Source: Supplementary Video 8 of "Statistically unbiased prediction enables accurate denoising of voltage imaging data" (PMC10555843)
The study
The authors develop SUPPORT, a self-supervised neural network that estimates each pixel of a fluorescence movie from its neighbours in space and time, leaving out the pixel itself. It is meant to remove random (Poisson-Gaussian) noise, and is tested mainly on voltage imaging of neurons and also on other kinds of microscopy.

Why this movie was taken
It is an additional test on a non-neuronal sample, cardiac cells imaged for voltage. The image is greyscale fluorescence in one square panel, with no printed labels, clock or scale bar in the frames seen. The first frame has a white horizontal line along the panel's lower edge and the last has none; this may be a moving divider between unprocessed and SUPPORT-processed versions of the same field, but that is not stated. The text available does not give the species, voltage indicator, treatment, microscope, frame rate, playback speed or scale for this movie.

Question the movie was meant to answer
How do the image of the cardiac cell sample and its fluorescence over time compare before and after processing?

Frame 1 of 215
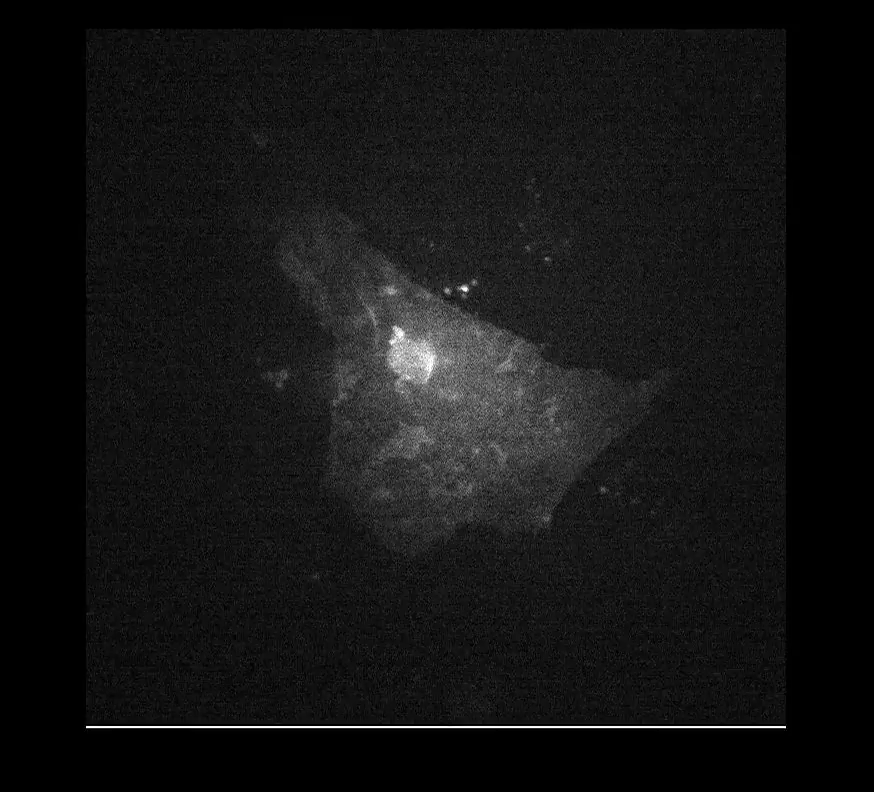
A single cardiac cell lies spread flat on its substrate, pulled into a polygon with tapering corners that are probably its adhesion sites. No labelled neighbour touches it, but unlabelled cells beside it would not show, so I can't say whether anything paces it or loads it electrically. Its surface membrane carries the voltage signal: in cardiomyocytes generally, sodium or calcium channels open to depolarise the membrane, calcium entry sustains a plateau and triggers contraction, and potassium currents restore rest. A voltage indicator turns that cycle into a change in brightness, but this one is unnamed, so I can't say whether depolarisation would brighten or dim the cell.

The broad, faint sheet of fluorescence probably comes from the thin upper and lower membranes. The much brighter rounded body with a small clump at its edge is probably the nuclear region. Surface membrane bulging over the nucleus could make it bright, and so could indicator held in the nuclear envelope, ER or Golgi; only the first would report surface voltage, and the second would dilute it. Short streaks and patches may be membrane folds or internal membranes, and the bright specks outside the cell are probably debris or shed vesicles.

One frame cannot show whether the cell is resting or firing, and photon noise blurs its thin margins. The test is whether processing reveals its structure and any voltage rhythm more clearly.

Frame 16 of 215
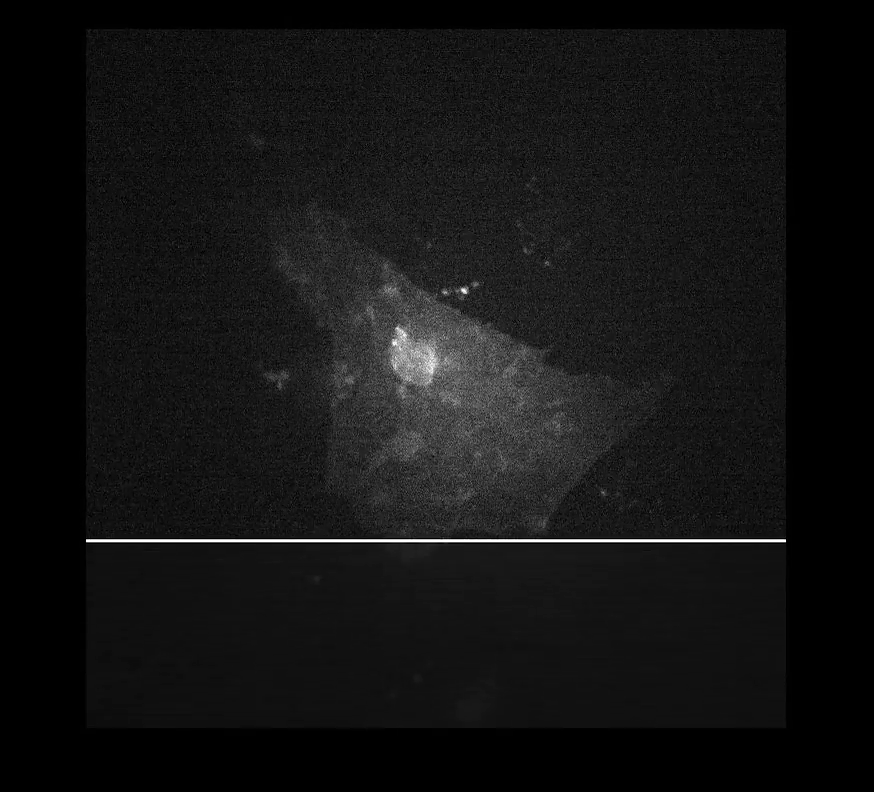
The cell loses fluorescence steadily from end to end, probably because its membrane voltage is changing slowly. Its sheet and nuclear region dim by about 12 to 18% between frames 1 and 16, in the narrow end and the broad side alike, while specks beside the cell lose only about 8%, so bleaching could supply part of the fall but probably not all. In cardiomyocytes generally, a plateau sags like this as L-type calcium current inactivates and outward potassium current gains on it. With the indicator's polarity unknown, a slow depolarisation reported by dimming is also possible.

The cell also deforms. Folds near its far corner shift toward that corner by about 1% of the cell's length, while the nucleus and the patch below it move by different amounts and in different directions, and the specks outside shift as well. A stage or focus shift would carry everything alike, so a slow contraction or relaxation, passed on to a compliant surround, fits better.

The rising divider has only reached the cell's lowest tip. Below it the grain is gone and the faint tip and nearby specks survive, which supports a processed version there, though too little cell is covered to judge its voltage signal.

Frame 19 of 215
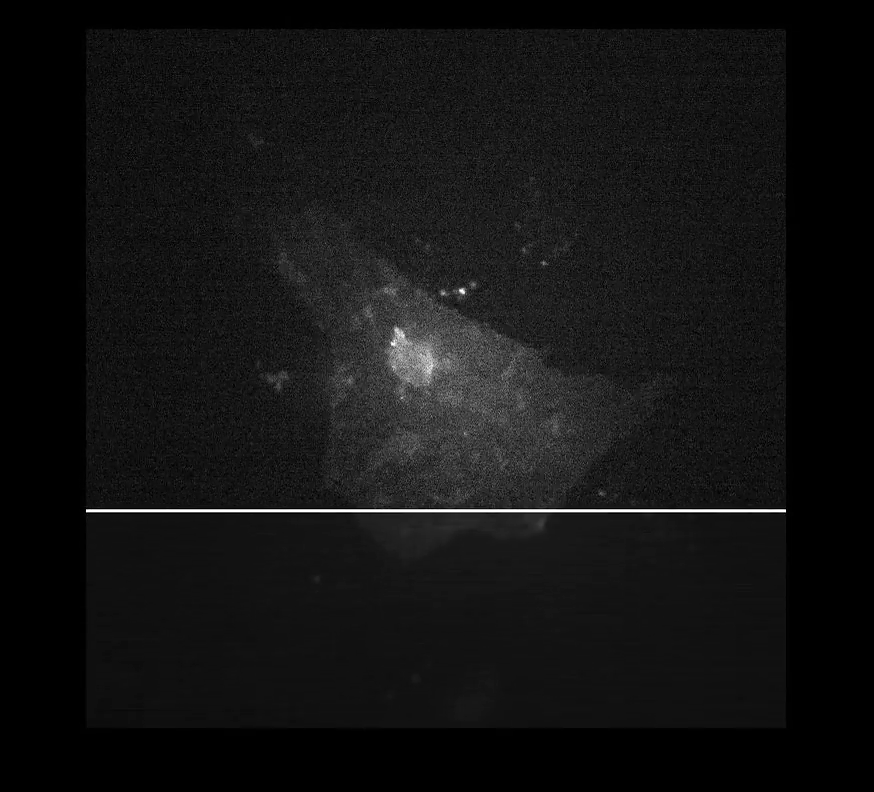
The cell dims faster, so its membrane voltage is probably changing more quickly. In these three frames the sheet loses about 9 to 14% of its fluorescence, nearly as much as over the previous fifteen, and the nuclear region loses a similar share, while the specks outside lose about 2%. A slow sag that accelerates is the shape of late repolarisation in cardiomyocytes generally, where each fall in voltage lets more potassium current flow. That would need an indicator that brightens on depolarisation, which is not yet established.

The nuclear region and its clump also jump slightly back toward the cell's narrow side, mostly in the last step, but the specks outside jump the same way by a similar amount. This step is therefore a small shift of the whole field rather than a separate contraction, and does not cancel the uneven deformation that came before it.

The divider has uncovered more of the lower margin, where the probable processed view shows a faint lobe and a corner joined by an inward-curving edge. Cells under tension often curve this way between adhesions, so the margin survives denoising.

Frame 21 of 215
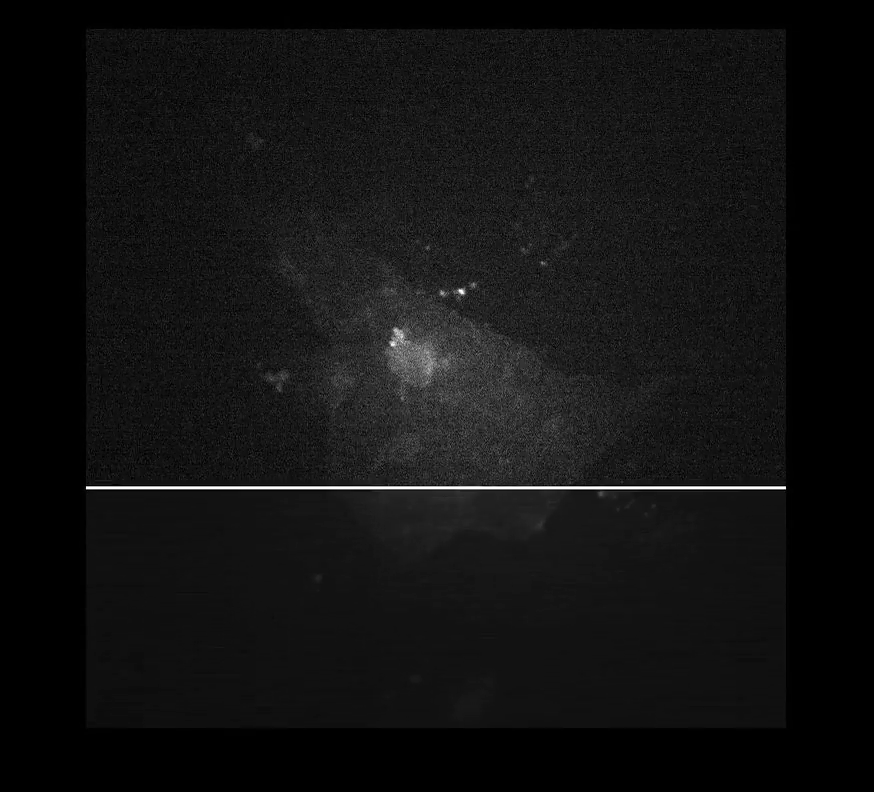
The cell dims steeply as a whole, very probably because its membrane voltage is now changing fast. The thin membrane sheet loses about a fifth of its fluorescence in two steps, from the narrow end to the broad side, and the nuclear body loses slightly more, while the specks just outside stay as bright. That argues against weaker illumination. The already processed lower margin also fades, so the drop is not just grain in the unprocessed view.

The slow sag followed by this steep fall looks like a cardiac plateau giving way to repolarisation, seen with an indicator that brightens on depolarisation. Depolarisation reported by an indicator that dims is less likely, because cardiac upstrokes usually have no such long lead-in. The sheet changes together, as expected when current spreads quickly through a single cell. Membrane patches and edges lose contrast too, but the specks outside stay sharp, so a loss of focus is unlikely to be the cause. Dimming over the nucleus may come from membrane above and below it.

The nucleus barely moves in these two steps, so no contraction accompanies the fall. Recovery or repetition would settle voltage against bleaching.

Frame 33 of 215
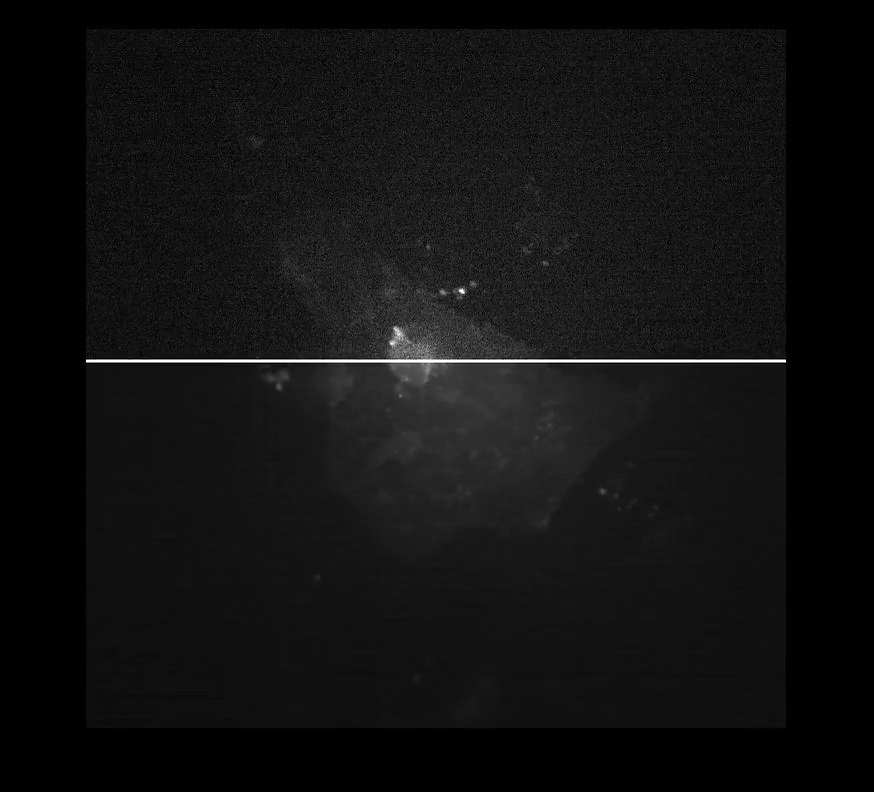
The cell finishes dimming within a few frames and then settles at a steady low level, so its membrane has probably repolarised and come to rest. The fall ends near frames 23 to 25, and from then on the sheet only flickers or rises very slightly.

The cell's interior returns as the voltage settles. Folds near the far corner move back toward the nucleus by about 1% of the cell's length, the nucleus follows by less, and specks next to the cell barely change place over the same frames. That fits mechanical relaxation trailing repolarisation, as calcium is pumped back into the SR and out of the cell, better than stage drift.

The processed view now covers most of the broad side and reaches the nucleus. The thin sheet there contains irregular patches and small puncta, probably membrane folds or ruffles and indicator in vesicles, rather than even membrane. The lower nuclear border looks smooth and brighter than its interior, which could be indicator in the nuclear envelope or surrounding ER, or surface membrane seen edge-on.

No regular striped pattern appears. Cultured cardiomyocytes often have few T-tubules, but their absence can't be judged at this resolution. The puncta could be partly shaped by the processing, although the coarser patches were already visible before it.

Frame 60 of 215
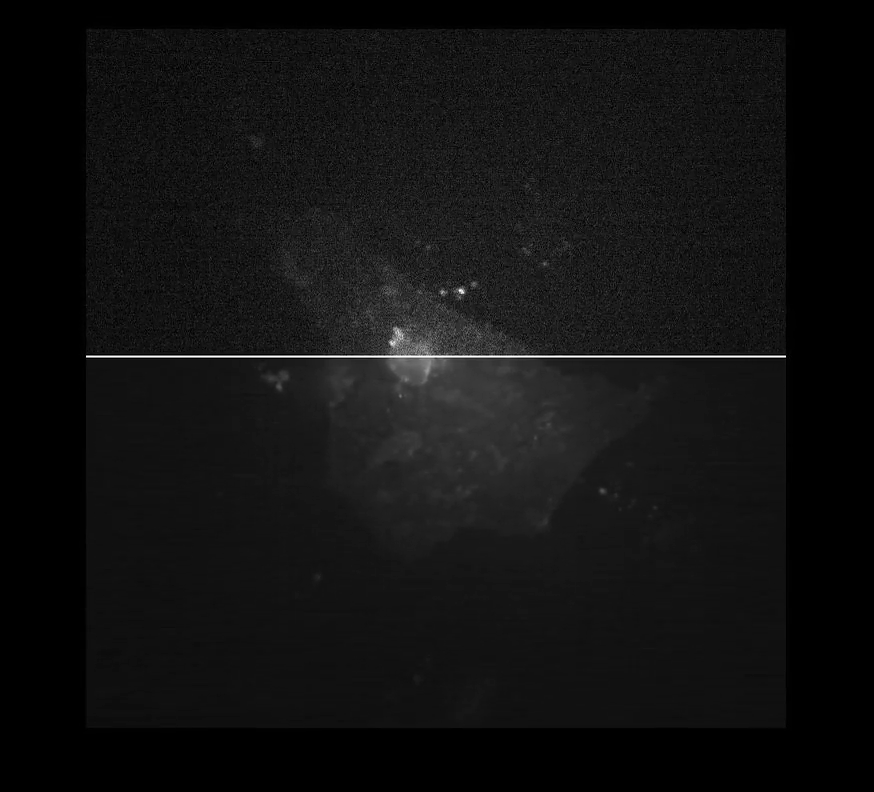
The cell rests mechanically while its membrane brightens very slowly, which may be a gentle diastolic depolarisation. The sheet gains about 6 to 8% of its fluorescence between frames 33 and 60, in both the raw and the processed parts, and the nuclear region gains as much; specks outside lose about 2%. The rise is small but steady, well above the flicker of the processed view. In spontaneously beating cardiac cells, pacemaker and calcium currents, opposed by little inward-rectifier current, move the voltage slowly toward threshold in this way; hiPSC cardiomyocytes are one example (PMC6990378). Slow recovery of the indicator is another possibility, and without calibration I can't choose between them.

The nucleus, its clump, the folds and the corners all keep their places, so movement or a change in cell height is an unlikely cause of the rise. The absence of fading also makes bleaching a poor explanation for the earlier dimming.

With the divider almost stopped across the nucleus, the processed half resolves a bright, uneven nuclear border, while grain hides much of the texture in the other half. The border could be indicator in the nuclear envelope or nearby ER, or surface membrane seen edge-on.

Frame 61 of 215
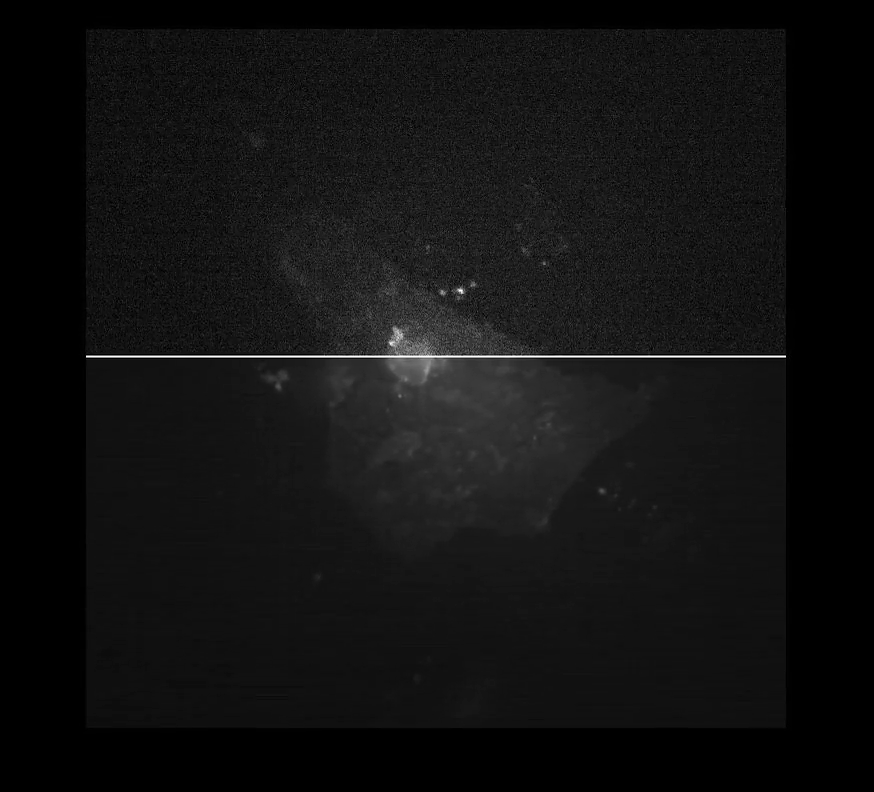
The cell shows no clear electrical or mechanical event over this single step. The unprocessed membrane sheet beside the nucleus looks slightly brighter and more even, but the processed broad side barely follows. A real voltage change should reach both parts almost together, because a single cell of this kind is usually close to electrically uniform. The mismatch therefore points to noise or video compression, although a denoiser that draws on neighbouring frames could also blunt a very brief change. One step cannot show whether the brightening lasts.

The nucleus, its clump and the anchored corners keep their arrangement. The puncta on the cell and the specks outside it shift together by a barely detectable amount, which fits slight stage drift better than myofilament shortening, since contraction should draw the cell's margins inward relative to the specks outside.

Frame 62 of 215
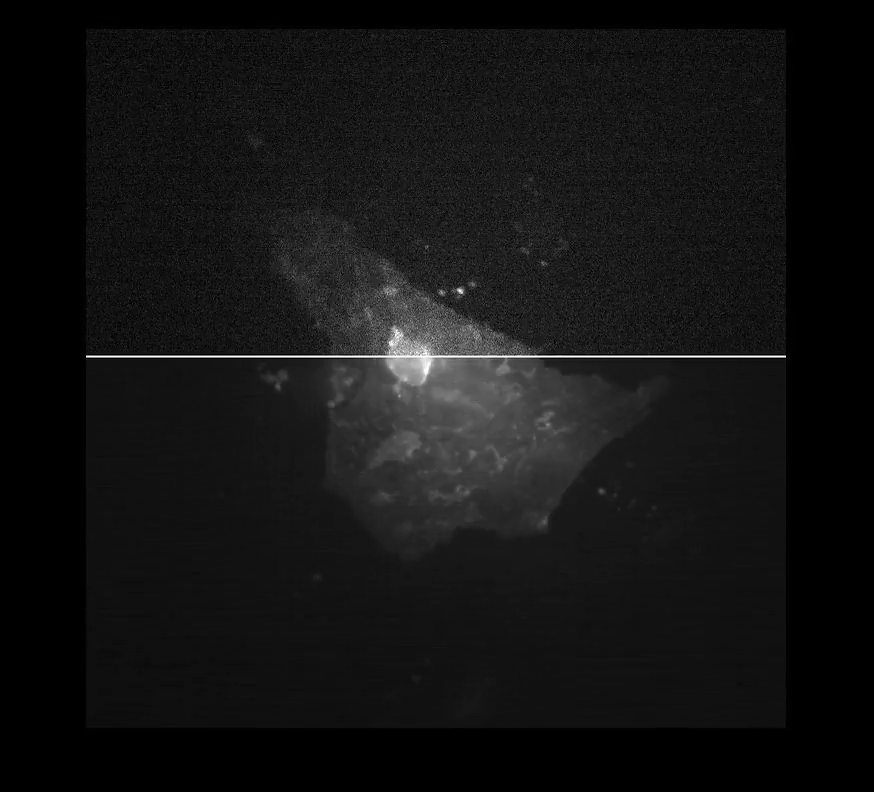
The cell very probably fires an action potential here. Its whole membrane brightens by about 45 to 75% in a single step, from the narrow end to the broad corners, while the specks outside stay as bright and sharp as before. That argues against a lamp or focus change. Such synchrony fits inward sodium or calcium current charging one electrically continuous membrane.

The earlier dimming now has its counterpart: the cell fell slowly, then steeply, to a low level near frame 23, and this rise is abrupt. Cardiac upstrokes are faster than repolarisation, so the indicator very probably brightens on depolarisation, and the long dim interval was rest. The slight brightening through that interval would then be a small depolarisation before threshold.

Folds and patches brighten with the sheet and gain contrast against it, so much of their indicator senses surface voltage. The nuclear region brightens at least as strongly as the sheet beside it, by about 65 to 90%, so it cannot be mostly unresponsive internal pools; the adjoining clump changes less, by about 40%. Corners and nucleus hold position, so no contraction shows yet. Raw and processed parts rise together, so denoising preserves this onset.

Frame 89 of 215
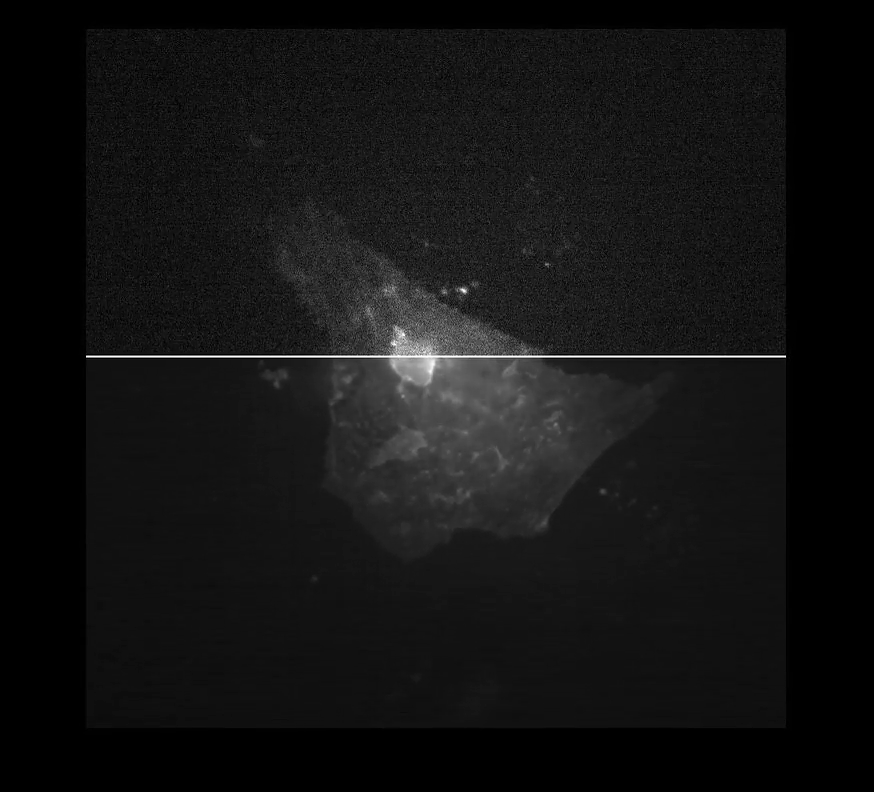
The cell completes its upstroke by about frames 65 to 70, then its plateau sags without collapsing. Sheet fluorescence is down to about 65 to 75% of its peak rise by frame 89, and the raw narrow end and processed broad side decline together. In cardiomyocytes generally this is L-type calcium current slowly giving way to outward potassium current. Without a frame rate, I can't give the plateau's duration.

The cell also contracts, a few frames after the upstroke. Its far corner and side margin, and specks beside that margin, first move inward by up to about 1% of the cell's length. By frames 84 to 86 the far corner has swung back beyond its resting place by about the same amount, and folds inside it are carried up to 1.5% toward it. Such a lag fits calcium release and myofilament shortening following the voltage.

Specks outside move too, by up to 1% and in different directions on different sides, so this isn't stage drift. The cell probably sits on a compliant layer or among unlabelled beating cells; a pull from such neighbours would explain the later outward swing. Folds and the streak change shape in the same frames, so contraction explains the changing texture better than focus drift.

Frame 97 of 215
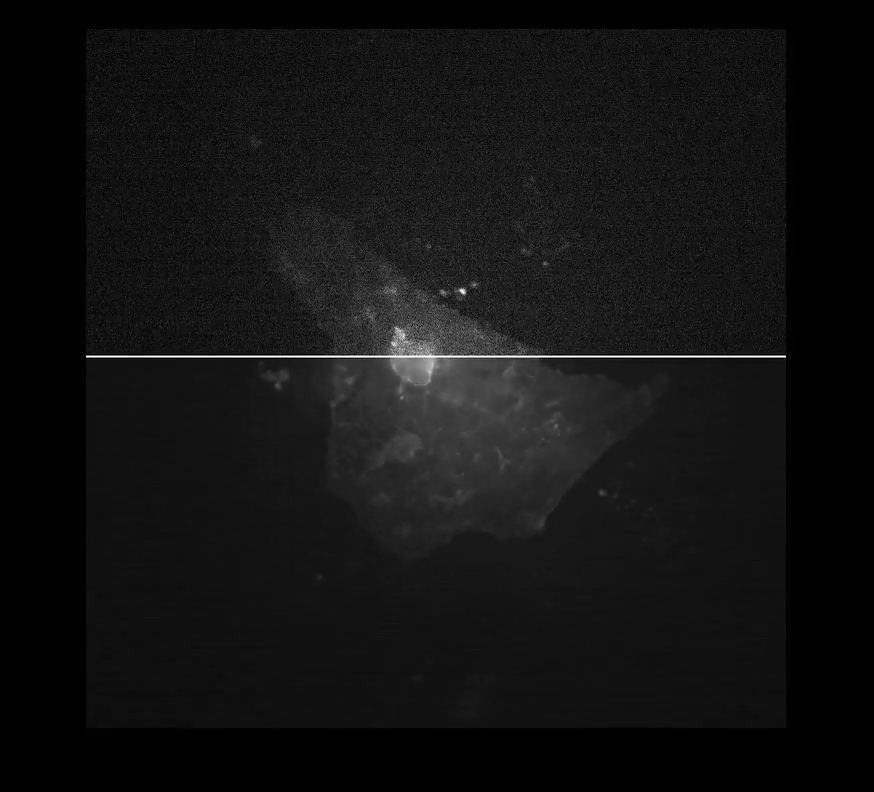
The cell is very probably repolarising. Its membrane sheet and nuclear region dim progressively, from about two-thirds of their peak rise at frame 89 to about one-third at frame 97, most steeply in the last steps, while the bright specks beside the cell keep their brightness, so weaker illumination is unlikely. In cardiomyocytes generally, L-type calcium channels inactivate and delayed potassium currents take over, ending the plateau gradually. The slow fall after an abrupt rise fits that sequence and supports an indicator that brightens on depolarisation.

The narrow end and broad side fade together across the raw and processed views, so denoising preserves this slower phase too. Folds and the patch below the nucleus also lose contrast, as they did near frame 21, while the specks outside stay equally sharp; the folds probably carry voltage-responsive membrane in focus, so their contrast falls with the voltage.

The cell's mechanical state lags. Folds near the far corner are still held about 1.5% of the cell's length toward it, while the far corner itself has begun to swing back and the lower corner is being drawn aside. Tension is therefore being redistributed before relaxation is complete.

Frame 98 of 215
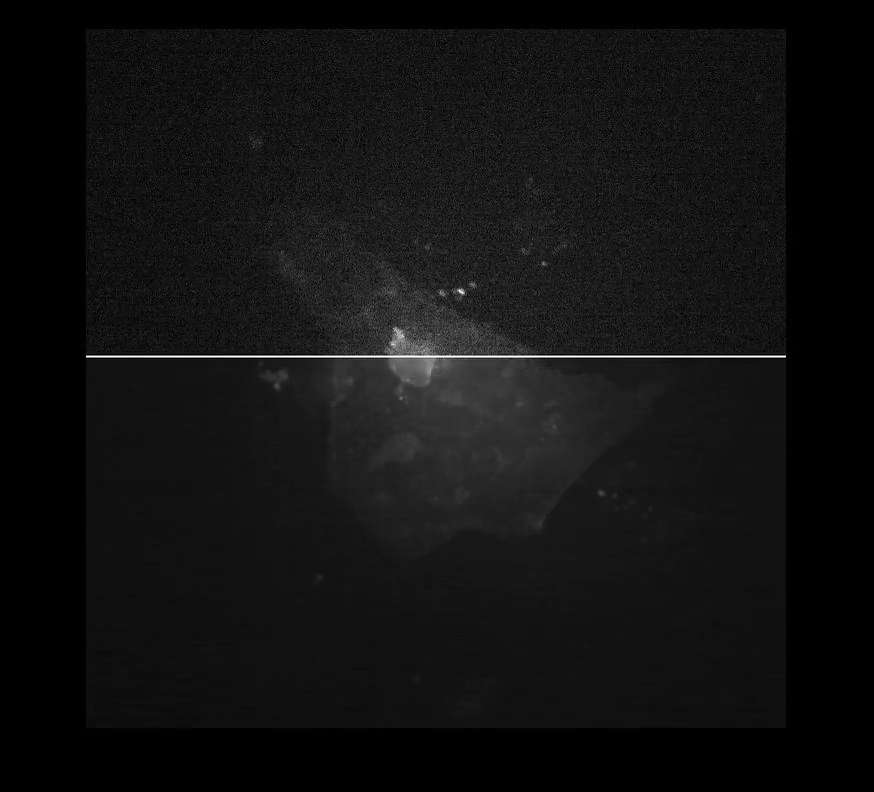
The cell continues to repolarise, and the fall steepens: this is the largest single drop of the beat. Its membrane sheet goes from about a third of its peak rise to about a tenth, together in the raw narrow end and the processed broad side, and the nuclear region fades by the same share, while the specks outside stay bright. In cardiomyocytes generally, late repolarisation speeds up as rapid delayed-rectifier current grows and inward-rectifier potassium current strengthens, each drop in voltage favouring more outward current. The steepest part of the fall thus takes only a few frames, although the approach to it took many, so the slow lead-in rather than the final speed is what separates it from the upstroke.

The folds, puncta and bright nuclear border lose contrast with the sheet, while the outside specks stay as sharp as before. A focus shift is therefore unlikely; the folds probably hold much of the voltage-responsive membrane that is in focus, and the processing or video compression may smooth what faint texture remains. The interior stays displaced toward the far corner, though the fold nearest it begins to return, so mechanical relaxation is only starting.

